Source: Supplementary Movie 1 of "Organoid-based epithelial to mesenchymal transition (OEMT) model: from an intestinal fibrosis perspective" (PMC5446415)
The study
The authors grow epithelial organoids in Matrigel from crypts of normal C57Bl/6 mouse small intestine or colon, and test how the cytokines TNF-α and TGF-β1, alone or combined, affect them, with intestinal fibrosis in mind.

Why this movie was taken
It follows organoid material under combined TNF-α + TGF-β treatment. The caption says colon-derived organoids, but the printed header says "Mouse Enteroids", so the tissue of origin is unsure. In the general protocol, 32 ng/ml TNF-α is given the day after seeding, and 8 ng/ml TGF-β1 plus TNF-α two days later; whether the clock starts at that second step is not stated. The view is a single greyscale panel that looks like transmitted light, with no fluorescent marker. The printed clock runs from 00 to 48 hr; the printed rate is 1 s per 3 hours at the start and 1 s per 0.75 hour at the end, so playback speed changes and there may be separate segments. No scale bar is visible in the frames seen. Text overlays are the authors' annotations.

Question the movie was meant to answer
How do the shape of the organoid and the appearance and position of its cells change, if at all, during combined TNF-α and TGF-β treatment?

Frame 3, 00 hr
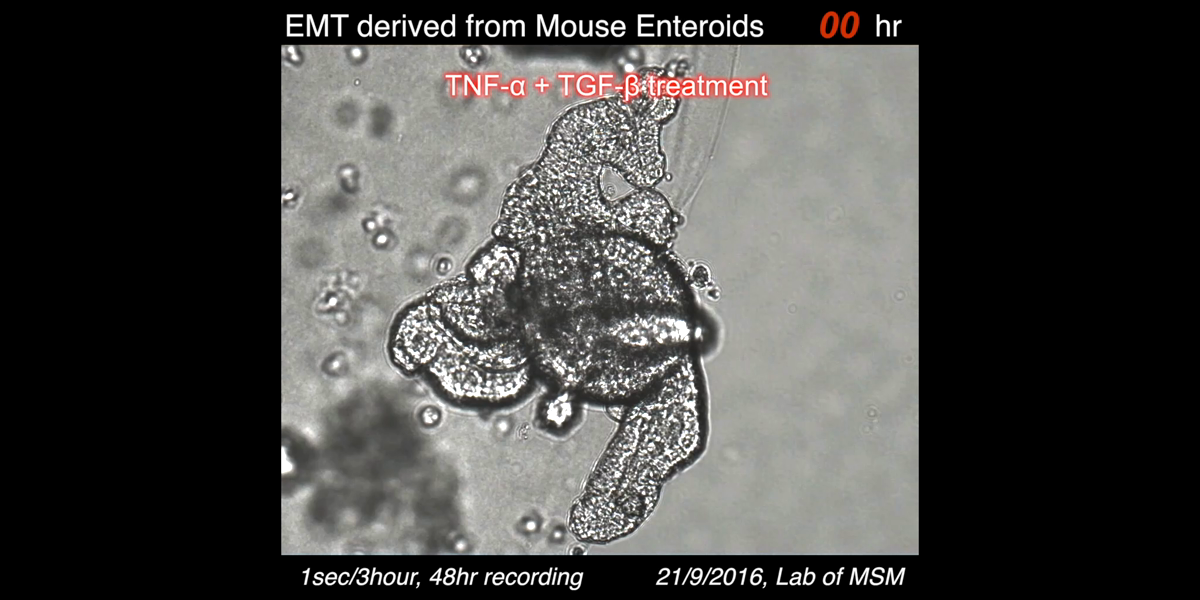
The organoid is a closed epithelium grown from intestinal crypt stem cells: one layer of polarised cells joined by E-cadherin junctions, with apical faces toward a lumen and basal faces against Matrigel. In such cultures, stem cells (with Paneth cells in small intestine) occupy the crypt-like buds, their progeny move toward the central body and differentiate, and spent cells are shed into the lumen. The experiment asks whether this architecture survives combined cytokines. TGF-β1, through Smad signalling, can repress junction genes and promote a motile, mesenchymal-like programme; TNF-α, through NF-κB, can reinforce that or kill cells. The title's "EMT" is the authors' interpretation, not something this frame shows.

At 00 hr the epithelium is still cohesive. Elongated, branching buds radiate from a thick central body, whose darkness probably reflects tissue depth and packed luminal debris, and the buds keep smooth, continuous borders. The lower bud has a lengthwise seam, probably its narrow lumen. Rounded bodies nearby are probably dead or shed cells, but when they were lost is unknown. No spindle-shaped cells are clearly leaving the organoid, although a thin, faint sheet with a fine edge beside the upper buds could be an already flattened cell or a fold in the gel; later movement should distinguish them.

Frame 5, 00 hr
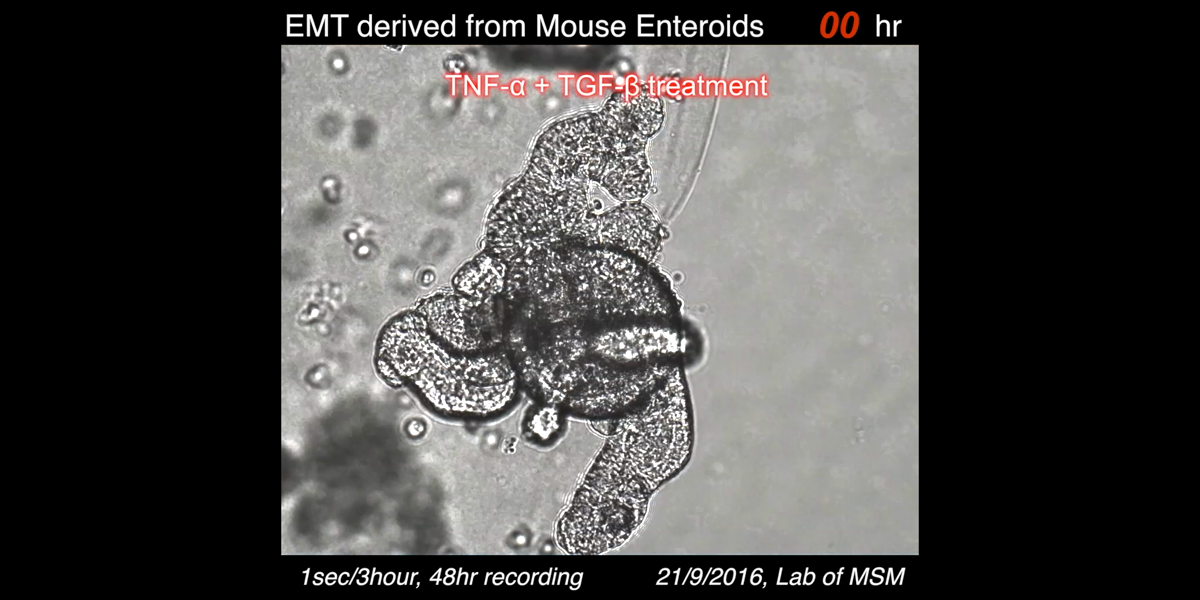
The organoid stays one cohesive epithelium, with little real change in the roughly 12 minutes between these two images. The neighbouring upper buds already pressed against each other, closing off a small triangular gap that holds a rounded body. That gap now looks slightly narrower, which could reflect slight bud swelling or bending, or only a different focal plane. Whether the two layers have fused where they touch cannot be told.

Focus has clearly shifted, because bud margins that were dark are now bright, so the body's sharper contour and the fading of the lower bud's seam are not evidence of remodelling. Elsewhere the outlines stay smooth, and no cells leave the epithelium, so there is no visible mesenchymal-like escape. A dark rounded cell or cluster beside the body is no longer there, probably drifted away or out of focus.

The faint sheet beside the upper buds shifts with the whole field rather than advancing on its own, so it gives no evidence yet of a spreading cell.

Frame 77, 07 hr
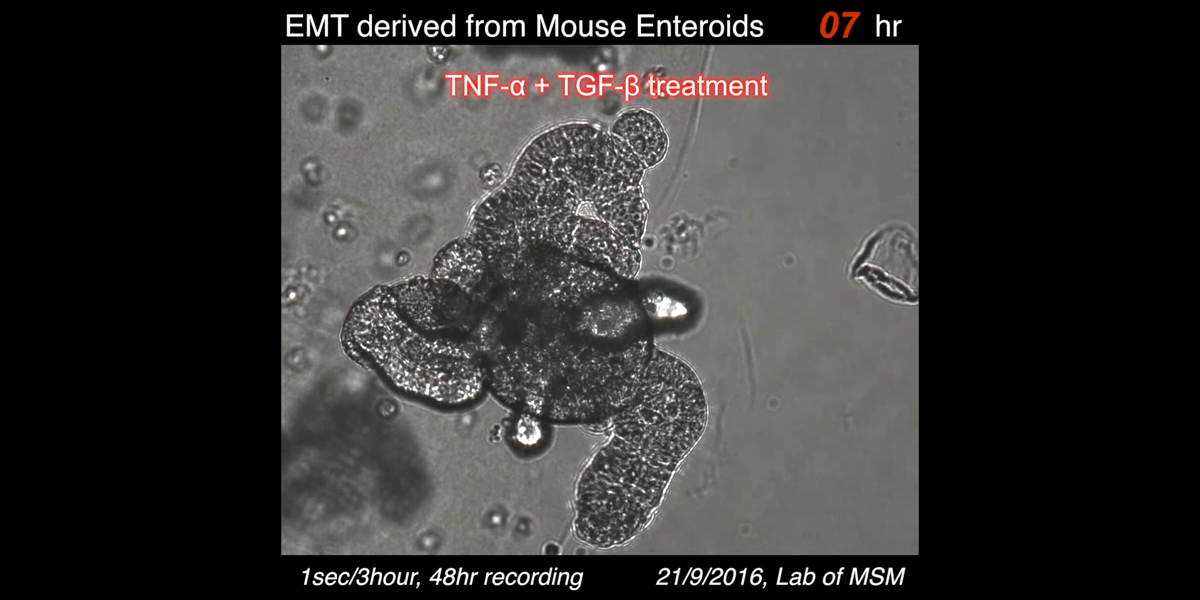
The organoid reshapes as a connected epithelium: its arms shorten, swell and bend without releasing cells. Over seven hours the upper arm draws toward the central body relative to nearby debris, its tip rounds into a distinct bud, and the small gap between neighbouring lobes nearly closes, mostly in the later hours. A bud overlying the body extends farther past its margin, while the lower arm broadens and bows outward, showing cell outlines and some radial striations that suggest columnar cells persist. Actomyosin tension, lumen fluid and continued bud growth could each contribute. The centre darkens, perhaps from thicker tissue or shed cells, though the whole image also dims.

Thin straight and angular strands cross the clearer area beside the organoid. They travel past it together, covering a cell width or more between images about 12 minutes apart, so they are drifting debris rather than crawling cells, and none can be traced back to the epithelium. The faint edge beside the upper buds keeps pace with the field, favouring a gel fold over a spreading cell. No EMT is yet evident.

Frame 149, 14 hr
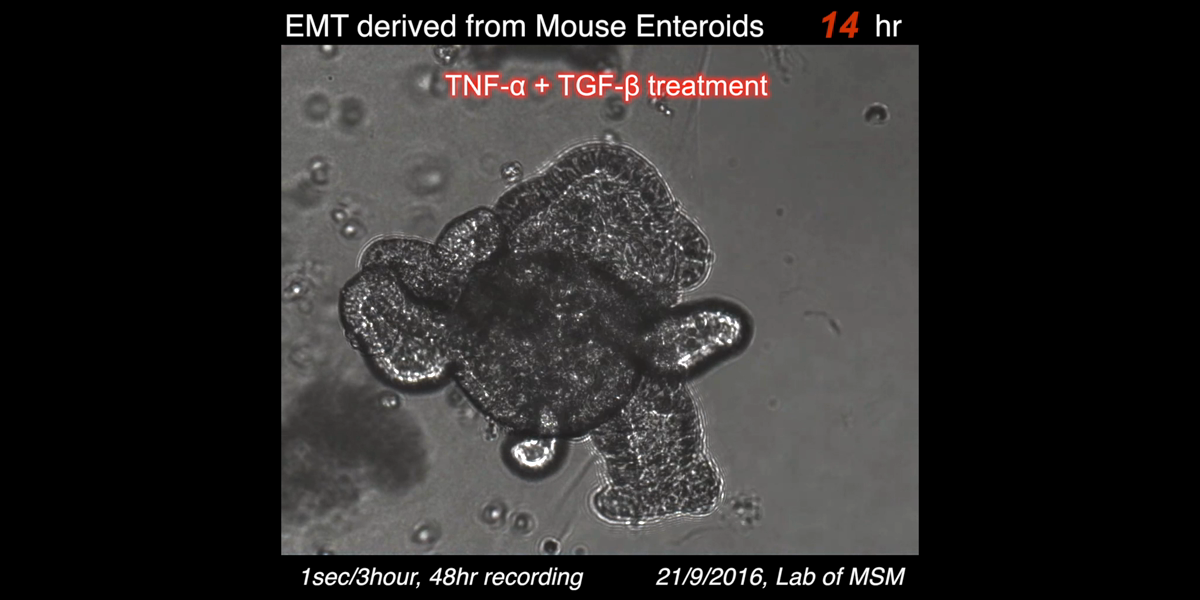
The organoid keeps remodelling as an intact epithelium, with its arms becoming shorter, broader lobes. In the upper lobe, the cleft closes to a point by about 11-12 hr, with elongated cells radiating around it. By 14 hr a rim of columnar cells surrounds a wide inner zone, suggesting that apical-basal organisation persists and the lumen may be widening, although a focus shift late in the interval could reveal the same pattern. The neighbouring terminal bud slides down the lobe's flank and flattens into it, without proving that their layers fused.

The lower arm shortens while its tip spreads into two corners from about 11 hr, which could be early bud splitting or compression along its length. The bud overlying the body extends steadily outward, through growth or swinging into view, so contraction is not uniform. Fluid pressure, actomyosin tension and proliferation probably combine.

Faint straight lines beside the lower arm could be strained gel or thin cell processes. No cell visibly leaves the epithelium, so EMT remains unsupported.

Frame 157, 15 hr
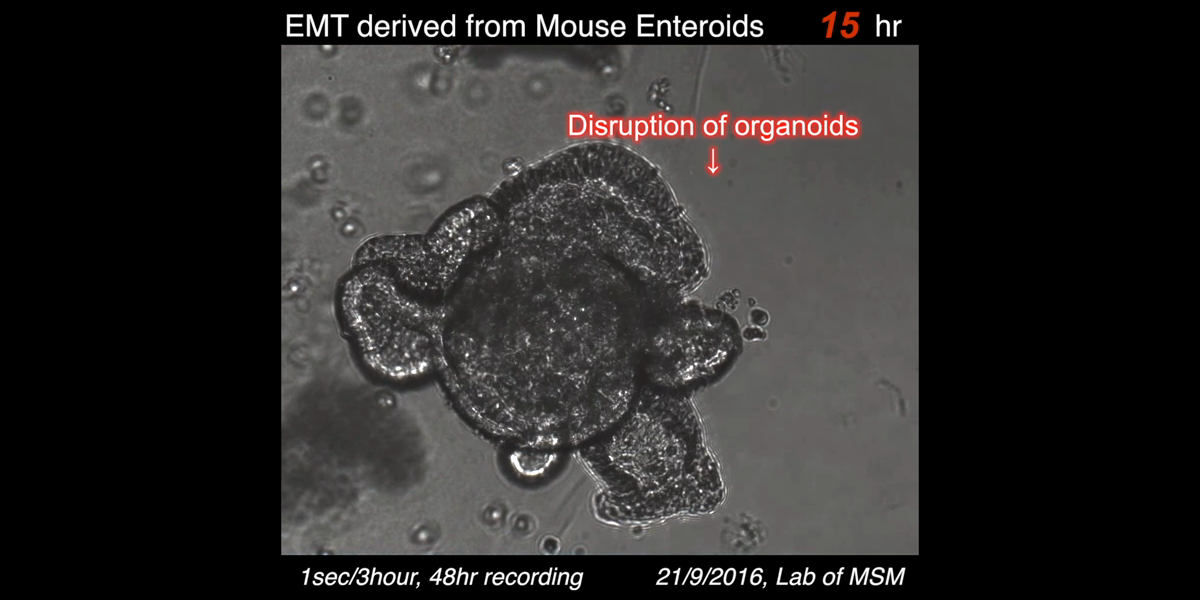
The organoid now releases rounded material outside its epithelium while its body inflates, the first visible loss of containment. A few small bodies appear in the cleft between the side bud and the upper lobe at 15 hr, and within a quarter of an hour a larger cluster sits against the bud's tip. Their round, uneven sizes fit dying cells, apoptotic fragments or luminal debris better than migrating mesenchymal cells. TNF-α-induced death with weakened junctions could release them, as could a small rupture under luminal pressure. No breach is visible, so their exact exit point is uncertain.

The central body rounds and widens by about a sixth in diameter within an hour, as the side bud shortens, the upper lobe's terminal bulge merges into a smoother contour, and the lower arm's inner zone becomes rounded. Contraction alone would not enlarge the body, so fluid accumulation in the lumen is the likelier driver. In other mouse small-intestinal organoids, a cytokine mix containing TNF-α caused bumetanide-sensitive swelling, rounding and more luminal debris, while untreated lumens stayed stable (PMC12920202).

The authors label this "disruption", but it is local: columnar rims persist, and no spindle-shaped cells visibly leave.

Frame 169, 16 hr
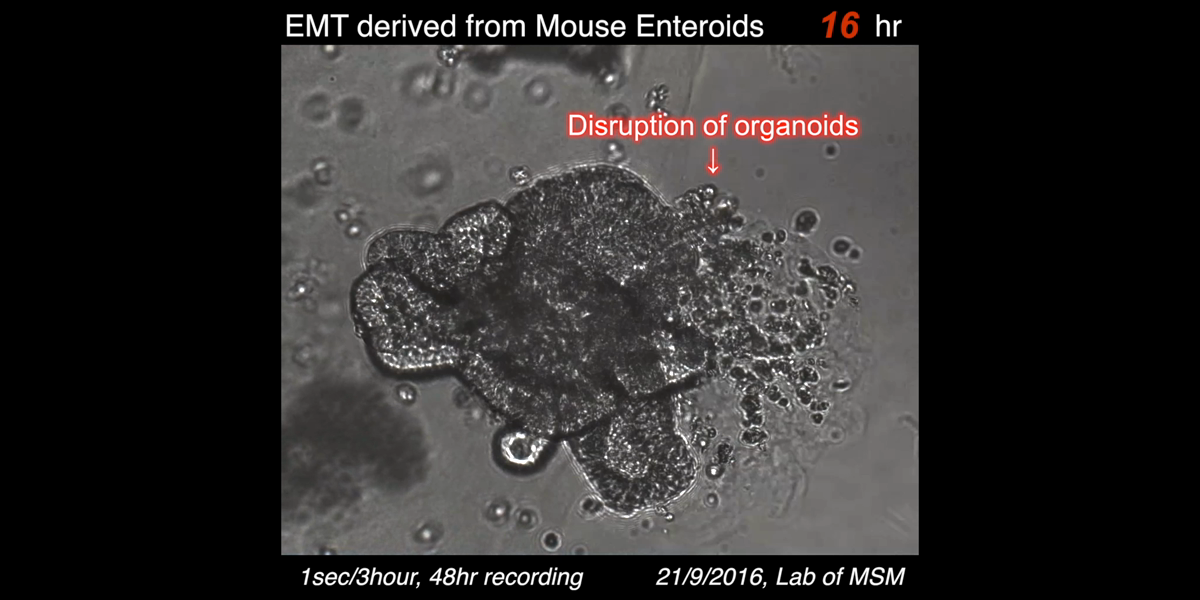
The organoid ruptures and its lumen empties into the surrounding gel. The earlier leak between the upper lobe and side bud first lengthens into a stream. Then, well under half an hour later, a broad fan of rounded cells and fragments erupts there, edged by wispy material that could be mucus or displaced Matrigel. This is far too fast for cell migration, so the fan is probably expelled dead cells shed earlier into the lumen, perhaps with some torn from the wall.

The remaining epithelium then recoils more slowly. The body loses its taut, round contour, the opposite buds are drawn inward, the lower arm's tip rounds, and radially striated, columnar-looking cells thicken the lower wall. This deflation favours luminal pressure as a main cause of the earlier rounding, and actomyosin tension probably helps close the wall down. TNF-α may have weakened junctions or killed cells, but untreated enteroids can also burst, so the cytokines' role is unproven. This is barrier failure, not yet EMT.

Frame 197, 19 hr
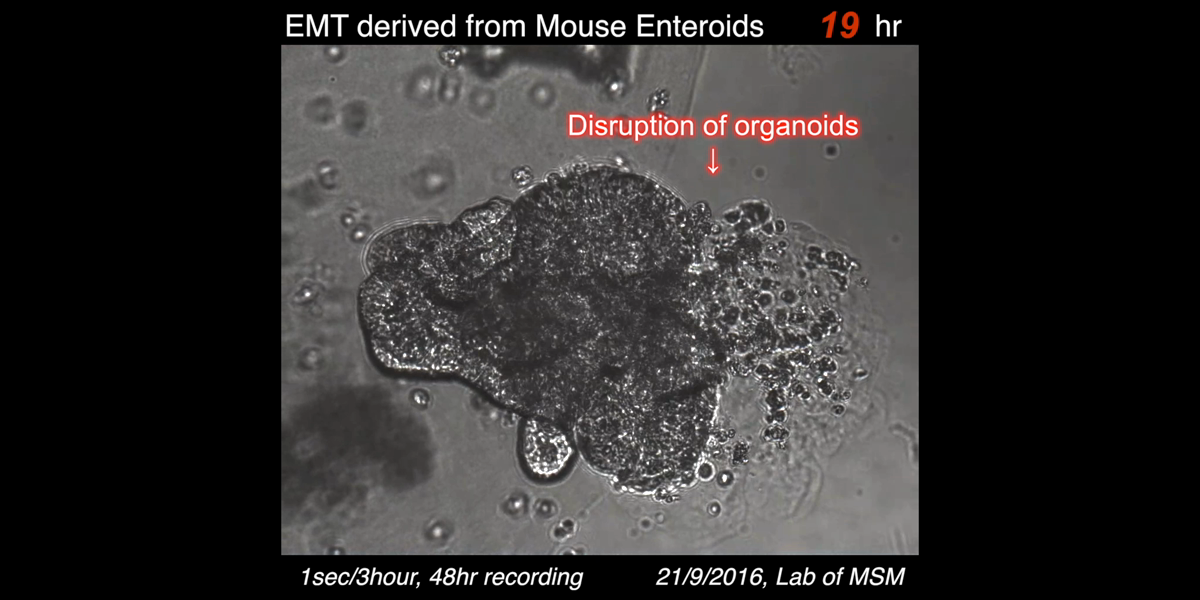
The surviving epithelium is compacting after the rupture, and its side chambers appear to be losing their lumens. The lower arm shortens and broadens into the body while its pale inner zone narrows to a slit and then disappears. The small neighbouring bud loses its open centre in the same steady way. Loss of luminal pressure plus actomyosin contraction would explain both, although focus could hide some lumen. The clefts between arms and body fade, which may be apposition rather than fusion.

At the wound, a cluster separates from the upper lobe and the tissue edge becomes better defined, as though the wall were drawing closed, but resealing is unproven. The expelled cells and fragments mostly keep their arrangement, supporting the view that they are passive, probably dead material.

The lower arm's outer border turns bumpy, and a round body appears beside it, probably an extruded cell or membrane bleb. TNF-α-induced death could contribute. No spindle-shaped cells emerge, so this remains contraction and shedding rather than visible EMT.

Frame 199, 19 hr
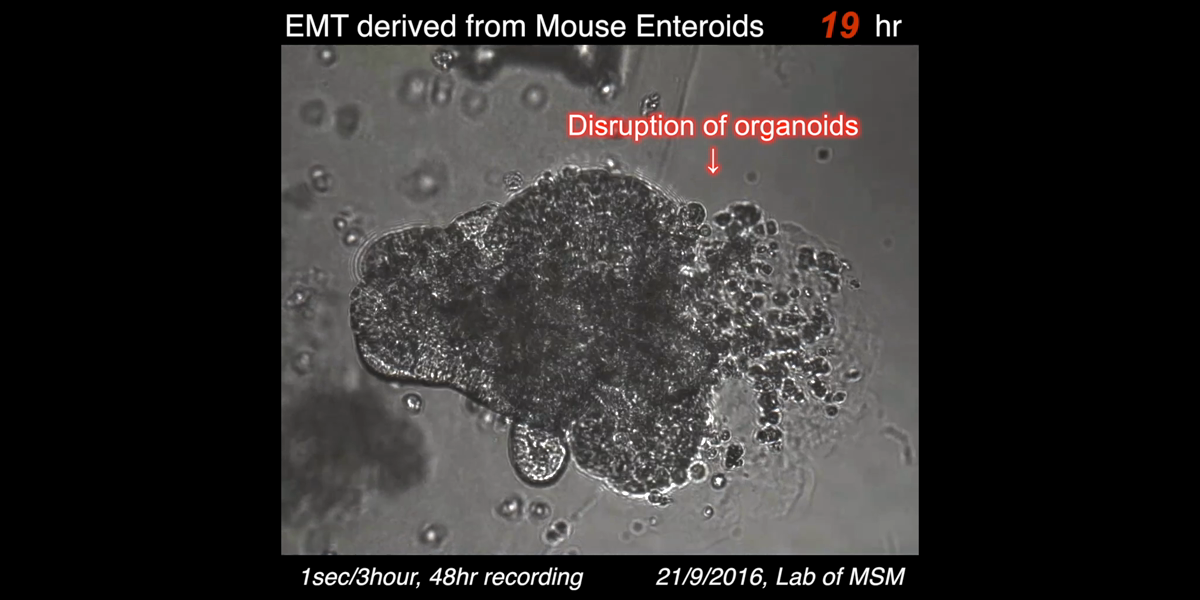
The surviving epithelium shows little real change between these two images, which are only about 12 minutes apart. The creases between the central body and its arms fade, the pale shoulder lobe looks smaller and the small lower bud's dim centre fills with granular texture, all in one step and across the whole organoid, while the outer contour barely changes. A shift in focal plane explains this better than lobes fusing or lumens closing so quickly. The fast recoil after rupture therefore seems to be over, and further compaction, if any, is slow.

At the wound, part of the loose cluster on the upper lobe's shoulder stands out as a distinct sphere with a smaller one beside it, probably loosened or dying cells, although focus may have revealed them. The expelled material remains largely in place, and the wound shows no clear resealing.

A faint straight line below the lower lobe could be strained gel or a thin process. No spindle-shaped cell can be traced from the epithelium, so EMT remains unsupported.

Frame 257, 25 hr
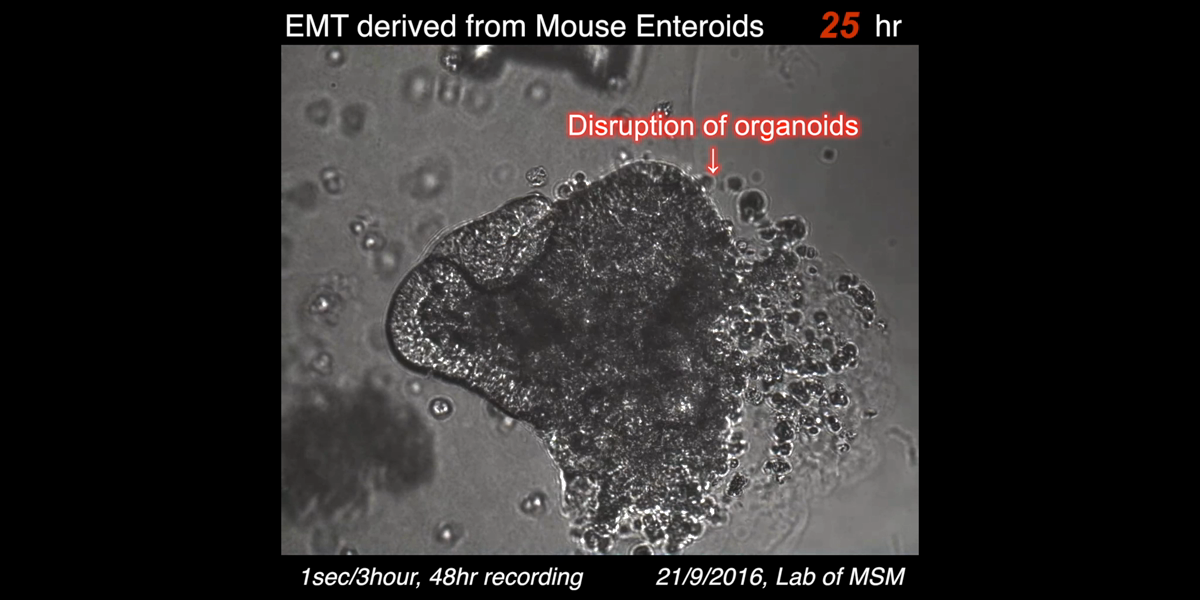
The epithelium changes from compacting to breaking up and spreading at its lower lobe. That lobe's border is still fairly smooth at 21 hr, becomes beaded with rounded cells or blebs by 22 hr, then advances as a ragged, still-connected mass to the field edge by 25 hr. The small neighbouring bud flattens into its flank between 22 and 24 hr, leaving a taut, concave margin. Weakened junctions with cell migration could produce this, as could TNF-α-driven death and loosening; the rounded cells do not distinguish them or establish EMT.

Gel debris beside the intact lobes is drawn toward the organoid by up to about two cell widths, and distant debris by only a fraction of one, so the tissue is probably pulling on its matrix through actomyosin and integrins. On the torn side, the expelled cells and wispy material sweep together in a smooth arc, outward near the upper lobe and alongside the wound lower down. Neighbours move alike, which favours carriage on a deforming gel over independent crawling.

On the opposite side, the pale shoulder lobe broadens behind a sharp crease, and the adjoining lobe shows a thick columnar-looking rim, so those lobes remain separate and epithelial organisation persists there.

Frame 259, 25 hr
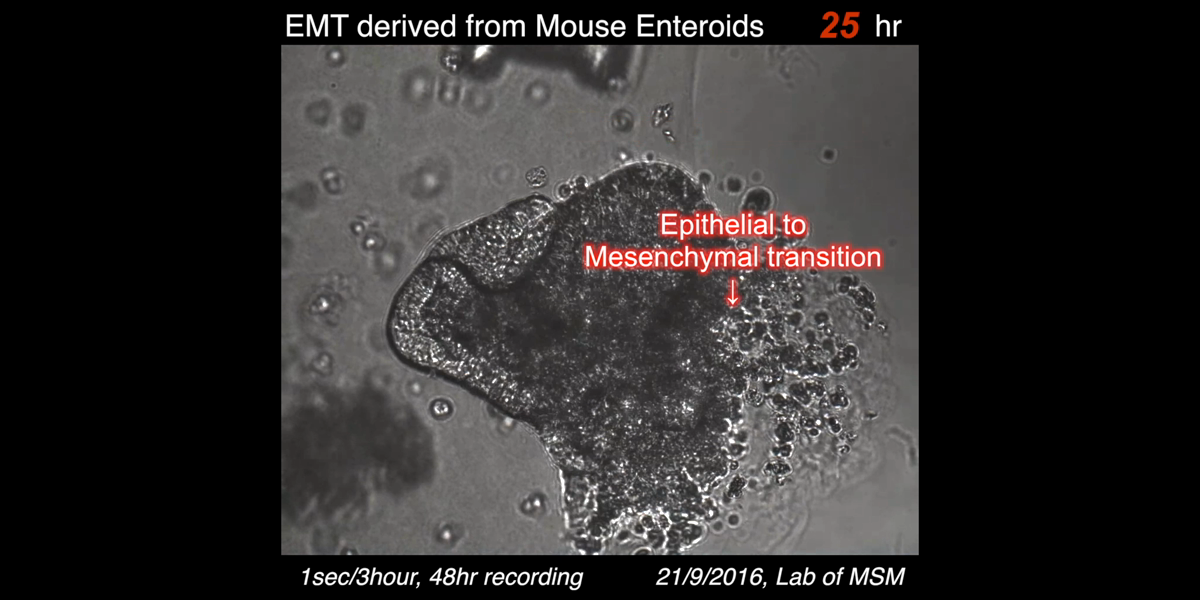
The organoid changes little while the clock still reads 25 hr, so the main news is the authors' "epithelial to mesenchymal transition" label at the wound. The cells and fragments there are still rounded and nearly unmoved, forming the same clusters as before. That fits expelled, probably dying material lying against a torn epithelial edge. A mesenchymal-like change would be better supported by cells elongating, extending protrusions and crawling out of the wall, and none can be followed doing so, although the label hides part of the edge.

The lower lobe's ragged tip rearranges slightly, its rounded cells shifting within a still-connected mass, so loosening there continues. The opposite lobes keep their smooth border and columnar-looking rim, so any loss of epithelial organisation is regional. TGF-β1 could already be switching on an EMT programme through Smads, but showing that would need markers such as E-cadherin loss or vimentin gain.

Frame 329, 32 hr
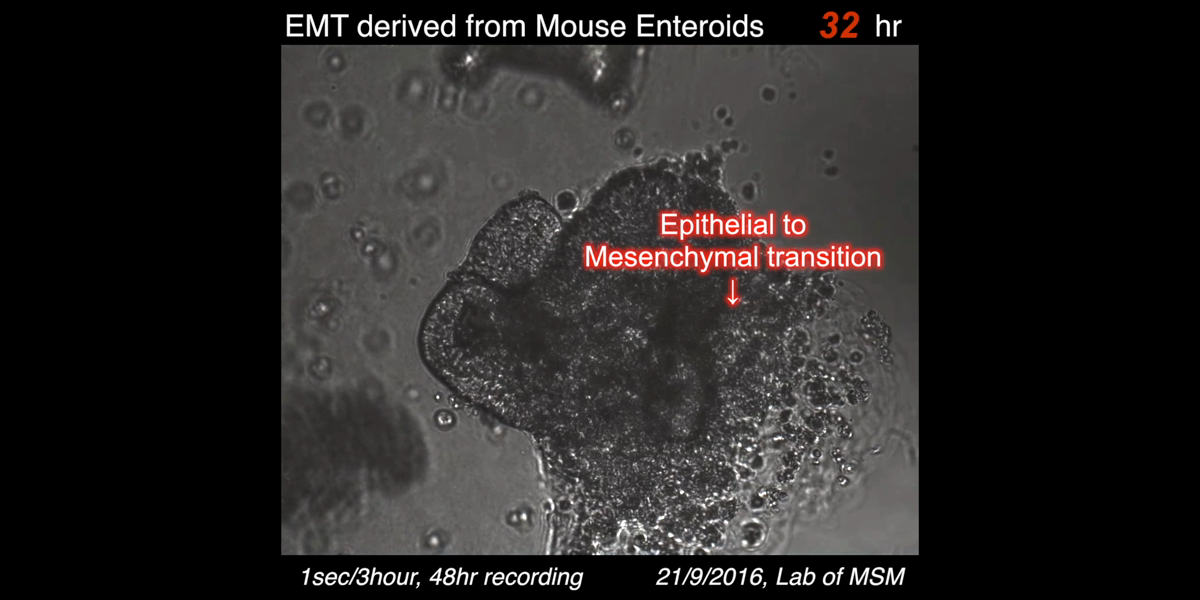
The organoid is now polarised into two behaviours: its torn and lower sides spread while its intact side retracts. At the wound, a granular, still-connected mass gradually advances among the expelled cells and fills much of the clear gap beside the lower lobe. The expelled cells themselves slide together, mostly alongside the wound toward the lower lobe, by about two cell widths in seven hours. Because neighbours and the wispy material around them move alike, they are probably carried as one field rather than crawling separately. The upper lobe's smooth wound-side border also becomes beaded and ragged from about 27 hr. Meanwhile, the opposite tip draws inward while the gel debris beside it barely follows, suggesting a weaker hold on the matrix there. The shoulder lobe rounds into a dome behind a deepening notch, its neighbour keeping a thick columnar-looking rim.

Collective crawling through integrin-matrix adhesion, with actomyosin pulling in the rear, could explain the advance, as could loosened tissue flowing out under contraction. A rounded body swelling beside the lower lobe suggests that cell death or blebbing continues.

No elongated single cells are traceable, so this is compatible with partial EMT without demonstrating it.

